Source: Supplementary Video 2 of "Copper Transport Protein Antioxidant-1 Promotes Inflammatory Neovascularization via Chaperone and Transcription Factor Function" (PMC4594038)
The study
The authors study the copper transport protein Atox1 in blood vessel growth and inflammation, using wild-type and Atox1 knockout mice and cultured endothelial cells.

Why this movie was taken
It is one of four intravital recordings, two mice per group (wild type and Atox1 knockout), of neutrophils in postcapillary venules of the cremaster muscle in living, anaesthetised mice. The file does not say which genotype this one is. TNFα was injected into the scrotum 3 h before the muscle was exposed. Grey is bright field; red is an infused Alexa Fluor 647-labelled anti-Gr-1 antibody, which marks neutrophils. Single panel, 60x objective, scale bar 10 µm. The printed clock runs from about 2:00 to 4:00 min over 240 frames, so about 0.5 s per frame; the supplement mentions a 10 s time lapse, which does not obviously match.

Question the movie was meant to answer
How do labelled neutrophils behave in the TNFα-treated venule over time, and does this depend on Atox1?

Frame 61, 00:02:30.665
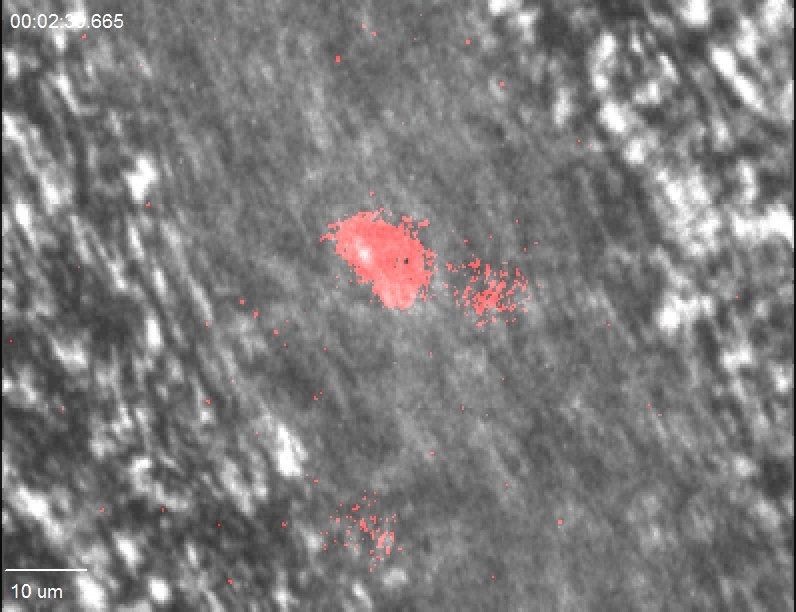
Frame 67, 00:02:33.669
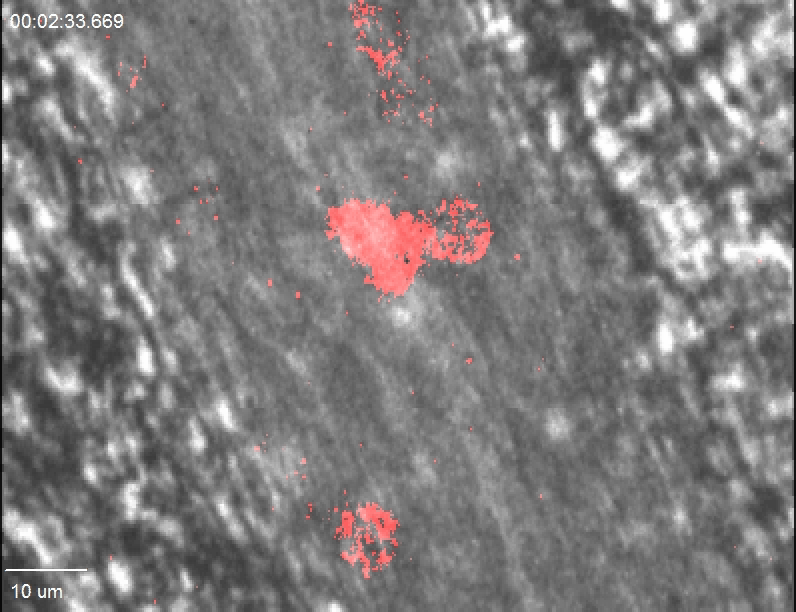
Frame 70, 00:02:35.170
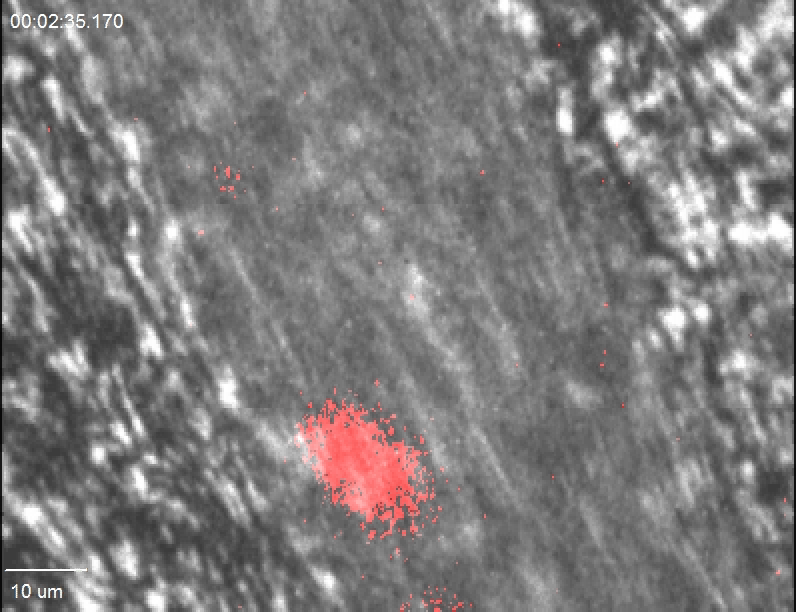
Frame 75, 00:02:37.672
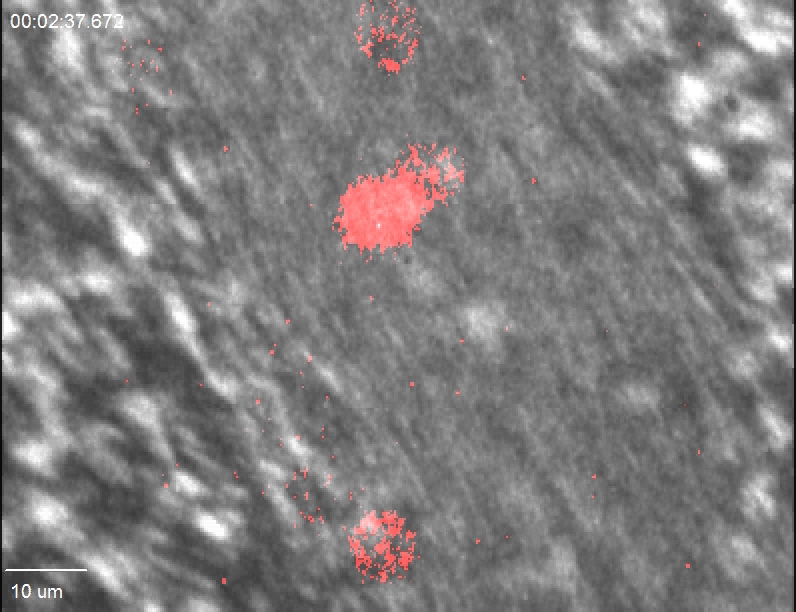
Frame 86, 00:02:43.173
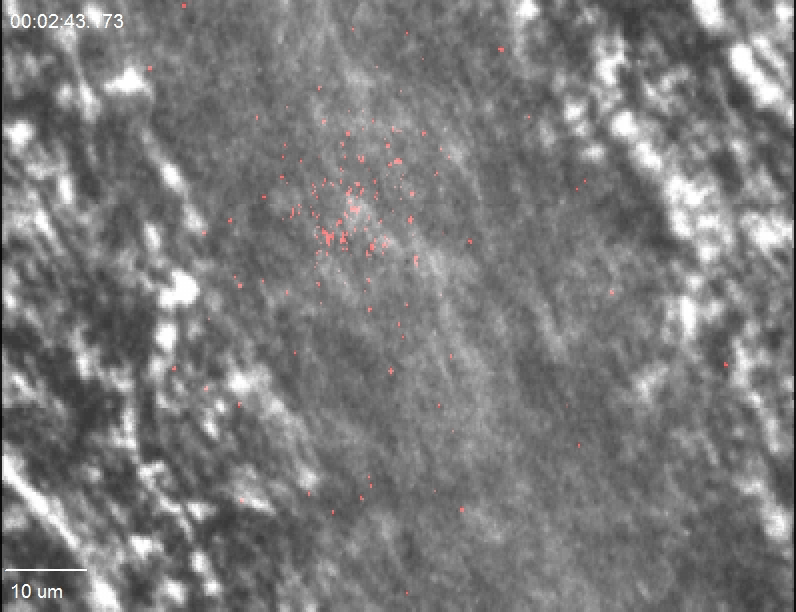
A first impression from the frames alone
Different neutrophils brake at nearly the same wall position over a minute apart: a possible adhesive hot spot, or a patch conditioned by the first cell. Seen: the bright neutrophil goes from skipping to nearly stopped at one spot (frames 61-62). A faint roller slows beside it (67-69). About 70 s later a newcomer in the same lane falls to about 1 µm/s roughly one cell diameter upstream of that spot (199-205), then crosses it at about 2 µm/s. By then the bright cell has crawled away toward the left wall, so its body no longer occupies the site. The early roller nearer the left wall (28-41) passed that level while speeding up, which suggests any effect is local. Notes 16-17 tied the newcomer's braking to the arrested cell itself and did not compare it with the original halt site. Known: selectins, ICAM-1 and chemokines are unevenly distributed on inflamed endothelium, and crawling neutrophils can leave membrane trails. Inference: a fixed sticky patch, endothelial junctions, or material left by the first cell could brake the second. Flow disturbance by the arrested cell is the main alternative. Only two or three passes are available.

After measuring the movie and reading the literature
Cells slow near one vessel-wall spot, perhaps by chance
In one inflamed vein, two of four bodies crossing a small stretch of wall slowed sharply there, but a third only dipped and the bright neutrophil skipped across before stopping just beyond, so a sticky patch is possible but not shown.

A bright neutrophil skips into view and nearly stops mid-vessel at about 2:31. Seventy seconds later a faint newcomer slows close by. The first reader suggested a sticky patch, or one conditioned by the first cell. The limits come first: the position test in this movie found nothing (7 tracks), no chance-overlap test was run, and neither adhesion molecules nor flow were imaged.

Both slowings are real. The newcomer falls from 11.6 to about 1.1 µm/s. But its slow stretch is centred 8.3 µm upstream of the first cell's halt, and it is accelerating (2.8-5.0 µm/s) as it crosses that halt centre. The early companion slowed 11 µm to one side. "The same position" holds only to about one cell diameter.

Four tracked bodies crossed within 8 µm of the newcomer's slow centre. Two fell below 2 µm/s: the newcomer, which defines the spot, and a refractile, red-negative object. That object moved at 4.8 µm/s, slowed from about frame 56 and came to rest 2.2 µm from the spot; the bright cell was still about 30 µm upstream at frame 58. The third, an early roller, dipped to 3.6 µm/s about 7 µm away but was fast at its closest approach. The fourth, the bright cell, skipped across and halted 8 µm beyond. The last two weaken a patch; the object's timing argues against conditioning by the bright cell. The object's identity is unknown, only a few windows precede the bright cell's arrival, and afterwards it lies at that cell's rear.

The arrested cell could itself slow the newcomer: they approach and touch. The newcomer is slowest before contact, though cell outlines merge from frame 208, so speeds in contact are less certain. One path cannot separate wall position from distance to the cell.

Chance is a strong rival. One cell crept at 0.2 µm/s 20 µm away, a late roller at 0.4 µm/s 48 µm away.

In Video 1, different rollers passing within 4 µm share speed tendencies weakly (r 0.16; 0.11 over 59 tracks and 288 pairs after stationary cells are excluded). This fades at 4-8 µm and is negative beyond, and the null is lenient. It makes uneven walls plausible in that venule only.

The opened source passages, Fig. 4 and supplement report venule averages, not maps. Nearest opened work: diapedesis hotspots in vivo; first-wave priming is also published. What is left is an anecdote of two bodies slowing at one place while rolling. I cannot tell whether it is a patch. Many rollers tracked before and after an arrest, with E-selectin, ICAM-1 and junctions labelled, would decide.

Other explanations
1) Chance overlap of stop-and-go rolling, about 30%. FOR: A and H spend 79% and 50% of samples below 2 µm/s away from the site; main-movie position test null; only one independent match. AGAINST: O and G slow spots 2.2 µm apart; Video 1 position dependence, weak.
2) Arrested C slows G by flow disturbance or tethering, about 15%. FOR: G slows as it nears C and ends touching it; D slows beside C. AGAINST: G is slowest before contact and faster (about 2.4-5 µm/s, merged segmentation) in contact; O and B slowed before C was there. Not separately tested: distance to C and wall position change together along G's single path.
3) C conditioned the patch, about 5%. FOR: order of events. AGAINST: O and B slow before C; G accelerates over C's footprint; no red residue evident in sheets viewed (dim material could be missed).
4) Breathing, focus or tracking artefact, about 5%. FOR: up to 20 px jumps in some frames; O competes with other bright specks. AGAINST: G's slowdown lasts about 10 frames while C stays within about 1 µm until their segmentations merge at f208.

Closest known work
Nearest opened: PMC6456621 (passages): intravital; several neutrophils enter the venule wall at the same hotspot, usually one or two per 100 µm. Same: successive neutrophils use one wall site. Differs: diapedesis, not slowing while rolling. Left as new: at most one anecdote of two bodies slowing 2.2 µm apart during rolling.
PMC10407253 (opened, passages): a first wave of neutrophils raises adhesion of a second wave 5 min later on cultured endothelium, through JNK1/MARCKSL1 filopodia; its introduction lists uneven adhesion molecules and L-selectin neutrophil-neutrophil binding. Same: conditioning idea. Differs: adhesion in vitro; our timing disfavours conditioning.
PMC8437435 (opened, passages): junctional membrane protrusions mark exit sites. Differs: diapedesis.
PMC4928115 (opened, passages): tethers and slings of rolling neutrophils. Its references list Damiano 1996, Circ Res, on variation in velocity of leukocytes rolling in venules; by title possibly the closest precedent, not found by search 36 and unread.

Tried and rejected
Tissue-template registration (a check failed): red and grey are displaced differently by breathing; raw coordinates kept. Main-movie position test: null, underpowered. First Video 1 test could have come from image edges or trends; repeated with controls: smaller, only at 0-4 µm once stationary cells were excluded, negative at 8-16 µm (partly expected from subtracting each track's mean). Shuffles do not remove dependence between pairs sharing a track, and automatic linking can swap identities, so p is optimistic. Distances from G to C after f208 withdrawn: merged segmentation. Not run: chance-overlap test for the two slow spots, Video 1 restricted to pairs >=70 s apart, tests in Videos 3-4.

